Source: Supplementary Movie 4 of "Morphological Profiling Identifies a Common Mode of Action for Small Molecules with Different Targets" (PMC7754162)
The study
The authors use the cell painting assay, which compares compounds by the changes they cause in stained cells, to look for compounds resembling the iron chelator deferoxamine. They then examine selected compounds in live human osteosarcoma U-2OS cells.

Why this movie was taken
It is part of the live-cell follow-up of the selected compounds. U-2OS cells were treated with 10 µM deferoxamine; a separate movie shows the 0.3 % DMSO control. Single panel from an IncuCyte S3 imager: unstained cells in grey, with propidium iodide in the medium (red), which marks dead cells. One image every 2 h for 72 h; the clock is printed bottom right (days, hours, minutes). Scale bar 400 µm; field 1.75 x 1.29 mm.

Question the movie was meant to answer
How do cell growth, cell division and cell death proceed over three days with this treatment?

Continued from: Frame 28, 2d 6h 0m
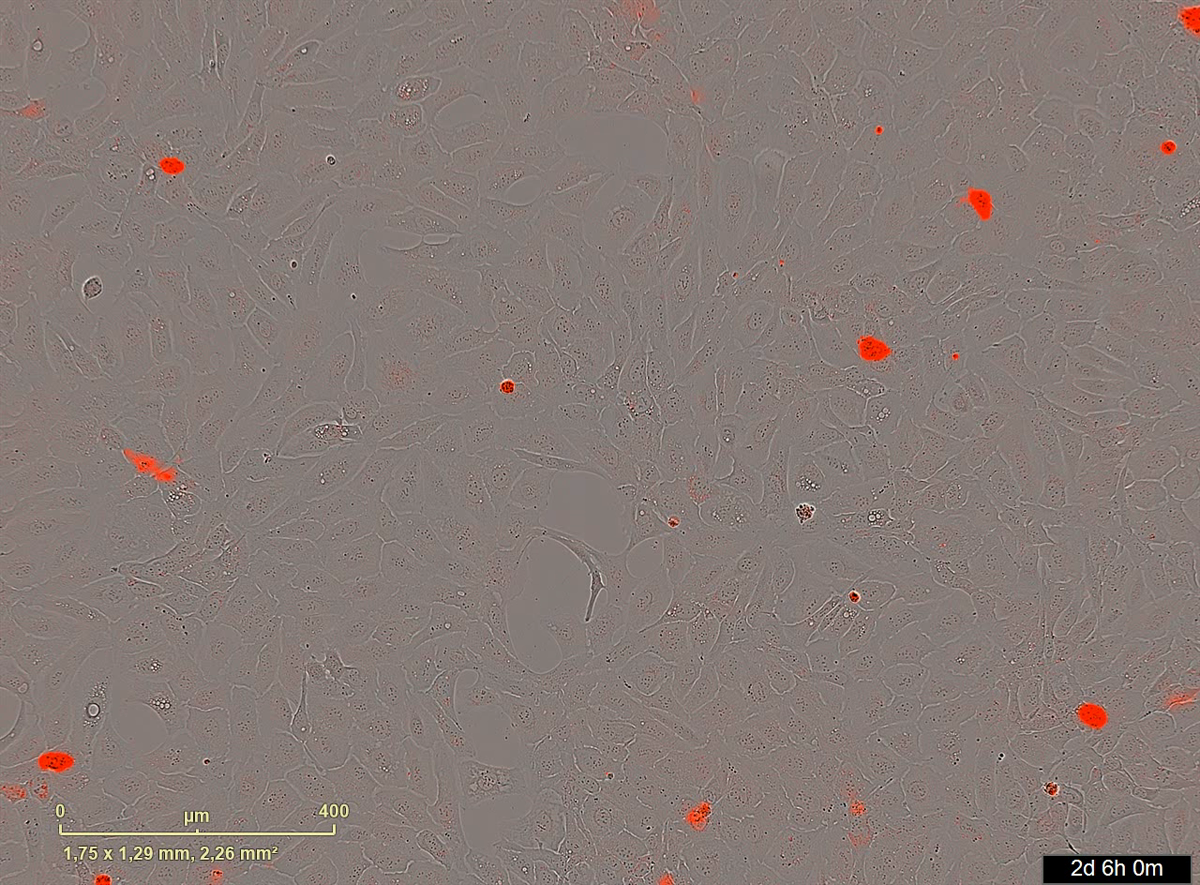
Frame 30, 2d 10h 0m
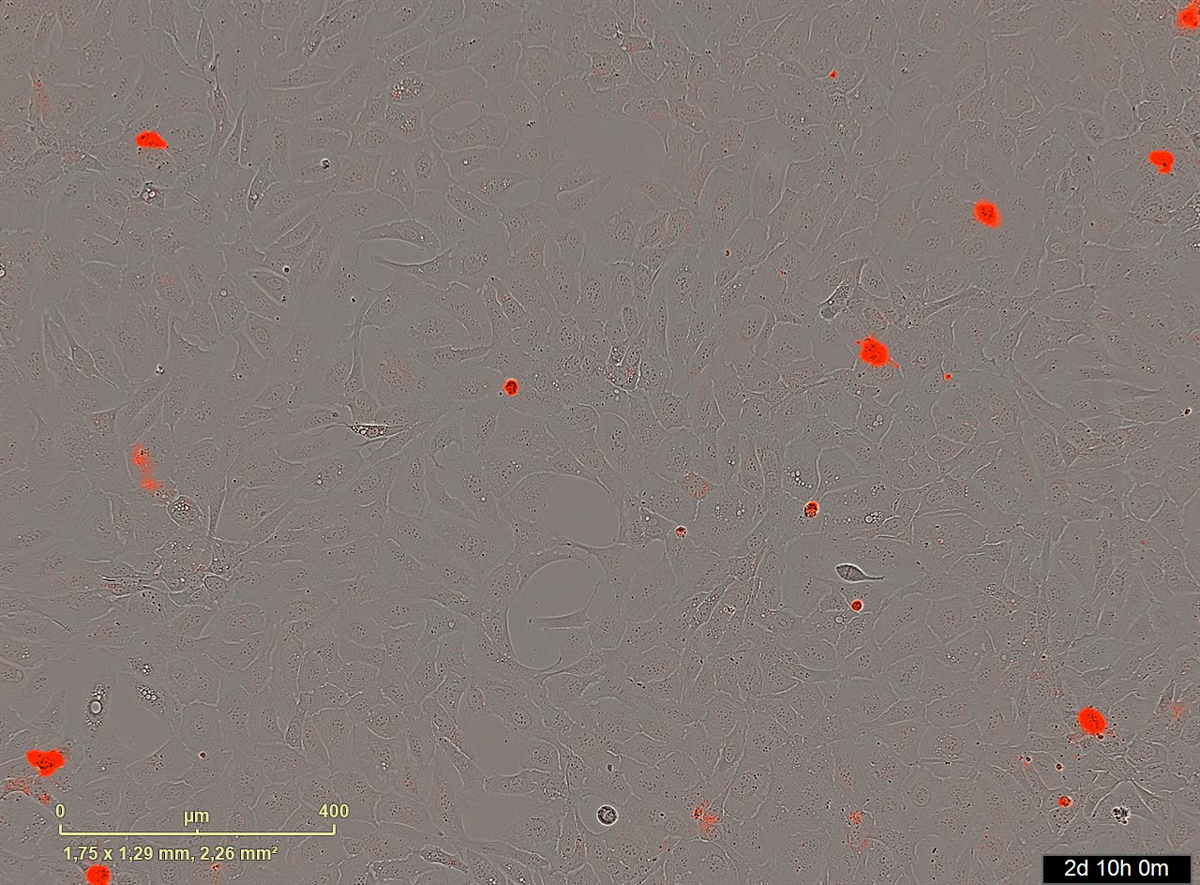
The U-2OS population is still mostly arrested and alive at 58 h, with little net growth visible and slow apoptosis. The round, dye-free cell at left has gone by 56 h, and two small, flat cells now meet along a shared border where it stood, still there at 58 h. This is most plausibly one of the rare divisions that escape the block. Another cell is round low in the field at 58 h, its fate open. Open gaps persist with smoothly curved cell edges around them, so space is still not limiting.

The blebbed cell right of centre, nearly dye-free at 54 h, compacts and admits propidium iodide by 56 h, repeating the order seen before. A partly stained body at lower right also brightens, and a fresh blebbed, dye-free body lies beside it at 58 h. One small corpse at upper right swells, while the drawn-out one at left and one near the bottom fade.

Vacuolated cells still exclude dye; one left of centre narrows into a dense spindle, perhaps losing adhesion. Slow, unsynchronised deaths suggest secondary stress during arrest rather than direct killing, though these images cannot establish the cause.

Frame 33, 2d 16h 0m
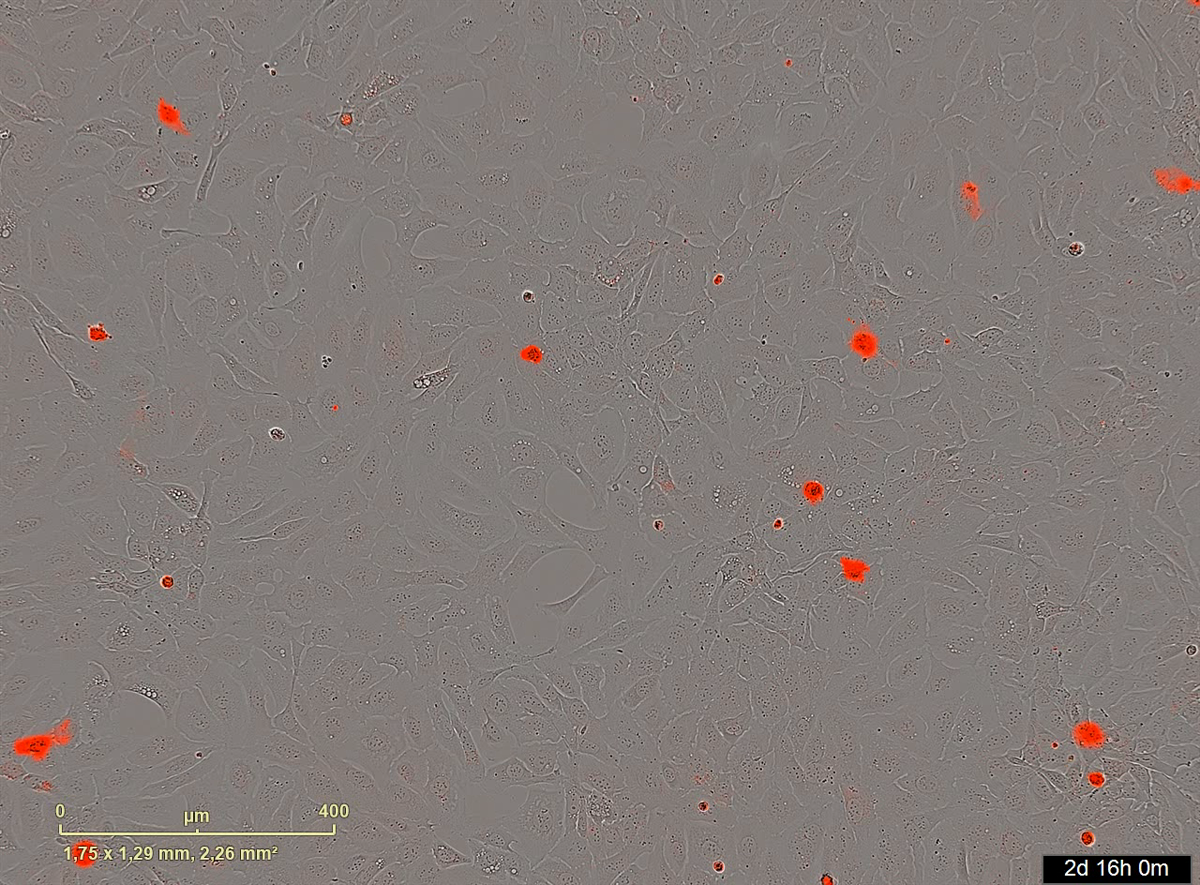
The U-2OS population remains mostly arrested and alive, but apoptosis appears to be picking up, with more cells blebbing and losing membrane integrity than in the preceding intervals. The blebbed lower-right cell admits propidium iodide by 60 h. One at lower left is blebbed at 60 h and clearly positive by 64 h; another farther up the left side goes from partly to strongly positive between 62 and 64 h. A small body right of centre also takes up dye by 64 h, while a blebbed one at upper right still largely excludes it. Lasting replication stress could be eroding survival, though a single interval cannot prove acceleration.

The round cell low in the field stays rounded and dye-free through 62 h. At 64 h a single flat cell packed with vacuoles lies about where it stood, with no daughter pair. At least four hours rounded and then respreading as one cell suggests mitosis that stalled and slipped without dividing, or temporary detachment. Flat cells are narrowing the central gaps by spreading or migrating, without evident division. The dense vacuolated spindle cell stays attached, moves and excludes dye, weakening my suggestion of adhesion loss.

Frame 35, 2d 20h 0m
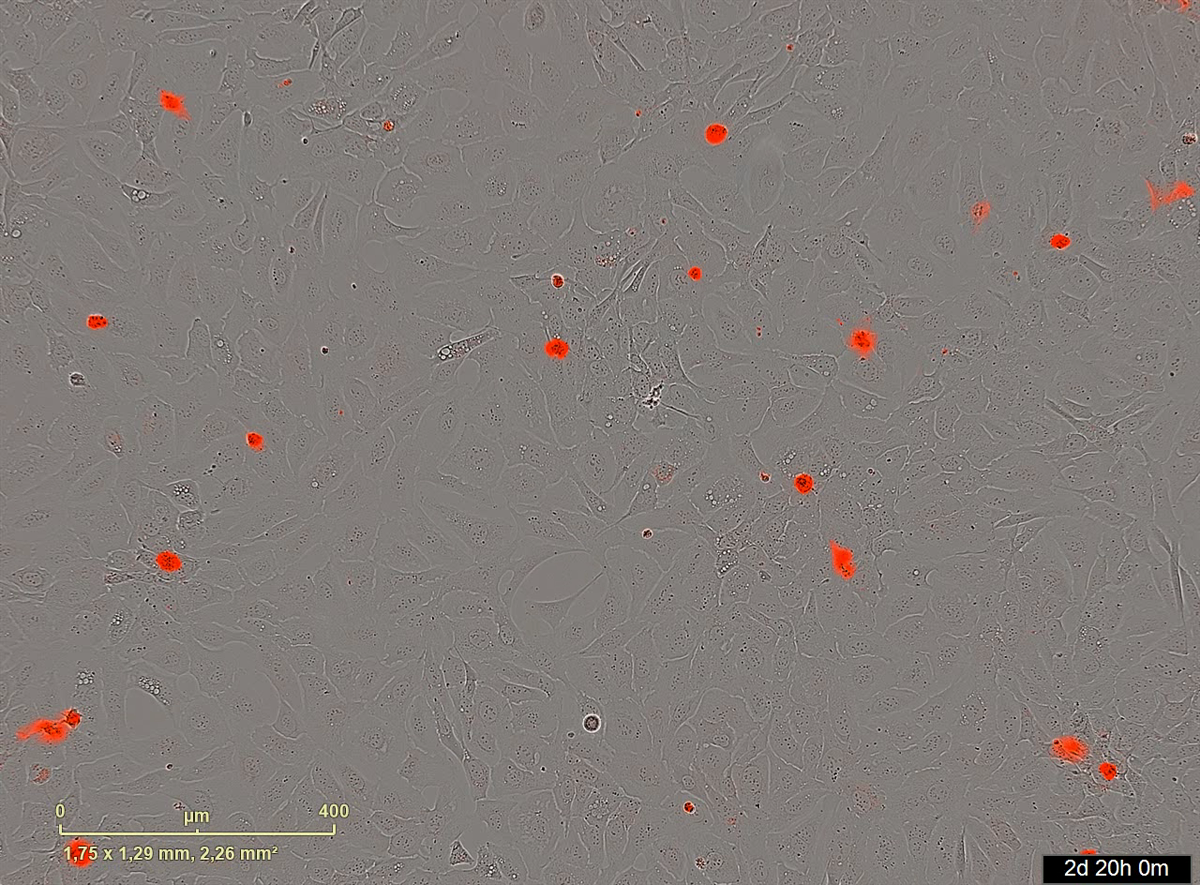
The U-2OS population is still mostly alive and barely dividing, but apoptosis continues at the higher pace, strengthening last interval's hint that survival is eroding. The blebbed cells at upper right and left of centre both admit propidium iodide by 66 h, as does a body beside the old lower-left corpse. A small body near the centre stains more gradually. A large, round, strongly positive cell appears in the upper field at 68 h with no blebbed stage seen there before; it either died within one two-hour gap or drifted in. Fresh candidates follow: a blebbed, dye-free cell at left and a shrunken, irregular refractile one right of centre.

A smooth round cell low in the field at 68 h excludes dye, perhaps a rare mitosis. Open gaps persist. If this is deferoxamine, prolonged iron loss may be pushing some stalled cells past repair, through replication stress or failing iron-dependent mitochondrial enzymes, while most tolerate arrest. Older corpses spread or fade, so dye still undercounts deaths.

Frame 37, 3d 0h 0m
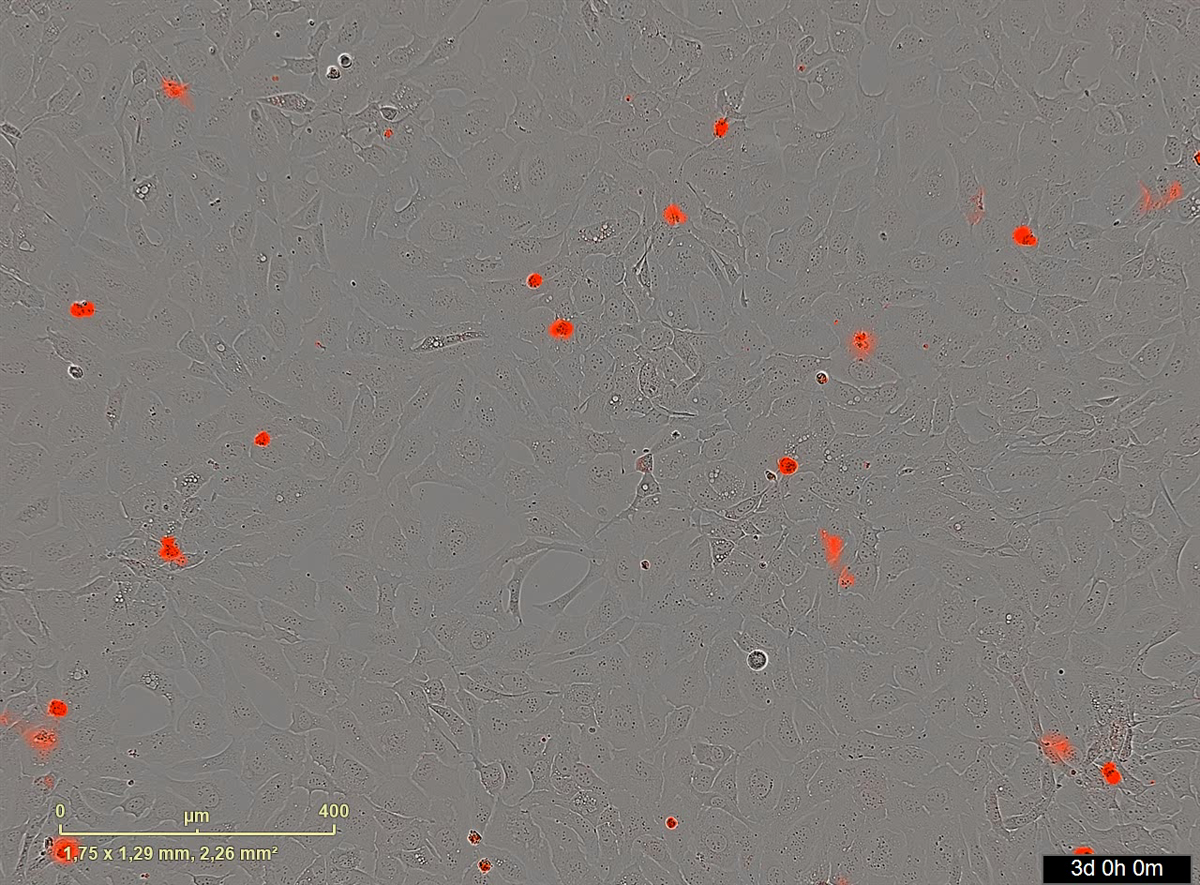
The U-2OS population ends the three days mostly alive and barely dividing, while apoptosis continues steadily. Two neighbouring cells near the bottom edge bleb together by 70 h and show propidium iodide in compacted bodies by 72 h. They could be sisters sharing the same damage, but their lineage is unseen. Another cell, right of centre, blebs at 70 h and is compact and faintly stained at 72 h. The blebbed cell at left still excludes dye, so the delay before membrane failure varies.

The shrunken refractile cell I listed as a death candidate has gone by 70 h, leaving only small dark granules among its neighbours; it may have respread or detached, or fragmented and been engulfed. The round cell low in the field has given way by 70 h to a granular flat patch, so it probably respread. A different cell farther right rounds up out of its flat footprint by 70 h and is still round and dye-free at 72 h, perhaps a slow mitosis. A refractile pair at upper left could be dividing or dying.

Overall, the treatment arrests growth more than it kills. This fits deferoxamine-induced iron starvation, although identifying the drug or arrest stage requires DNA-content or iron-rescue data.

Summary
U-2OS cells grow by copying DNA, rounding up, dividing and respreading. If this treatment is deferoxamine, iron loss would disable ribonucleotide reductase, so cells short of deoxynucleotides would stall at G1/S or in S phase (PMC3775231), while those already past it could still divide. The population behaved that way. Rounded cells and pairs gave way to flat neighbours from 0 to about 14 h, with about twenty figures in the field at 8 to 10 h. They fell to about half by 12 h, five by 16 h and one or two at 20 to 22 h, with wide gaps still open. Rare divisions leaked through later, for example at 36 h and between 54 and 56 h. In one central region I count roughly 75 cells at 0 h, 110 at 22 h and 100 at 72 h, so the gaps closed by spreading, migration and probably cell enlargement rather than division. Most cells stayed attached and excluded propidium iodide. A minority blebbed, compacted and then took up dye, as expected of apoptosis followed by membrane failure. These deaths were sporadic for two days and somewhat more frequent from about 50 h.

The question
Growth by division continues for roughly 14 h, then nearly stops; death is slow and scattered, and most cells are alive at 72 h. The movie answers this clearly for the overall pattern, less so for cause. The companion movie that file order makes the DMSO control sets the scale: there, rounded cells never fade, the layer is almost closed by 48 h while still dividing, and about 170 dye-positive bodies lie in the field at 72 h against about 23 here. Crowding is therefore an unlikely reason for this arrest, and the late deaths here need not be drug-specific. In the companion movies placed as doxorubicin and topotecan, rounded cells are scarce by about 4 h, so the longer delay here fits a slow or pre-replicative block better than an immediate G2 block. Corpses fade, so dye undercounts cumulative death. Treatment labels are inferred and each condition is one field, so deferoxamine as the cause is not established; in other osteosarcoma lines it raised the G0/G1 fraction and, at 12.5 to 100 µM, cut viability (PMC8268062).

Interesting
First, many cells look broader and flatter at 72 h than at 22 h, some with large nuclei, with no more cells covering more of the substrate. Growth may continue without division, perhaps leading toward senescence, which hinokitiol, another compound that arrests U-2OS in S phase, triggers through p53 (PMC8835861). I am fairly sure of enlargement, unsure of senescence. Segmenting cell and nuclear areas, then staining for senescence-associated β-galactosidase after washout, would test it.

Second, some attached cells carry clear vacuoles while excluding dye: single ones are visible by 22 h and dense clusters are prominent after two days. These could be swollen endolysosomes, macropinosomes, lipid droplets or engulfed debris. The control also shows a few, so they may not be specific to the treatment. LAMP1, dextran-uptake and neutral-lipid labelling would separate these options.

Third, cells that round up long after the main arrest have different outcomes. The pair at 36 h looks like a completed division, while a cell rounded for at least four hours around 58 to 62 h appears to respread as one vacuolated cell. Some may slip through the block and then fail in mitosis. I have moderate confidence in the first and low confidence in the second. Imaging every few minutes with FUCCI and histone markers, with and without added iron, would show whether they divide and where the others stopped.

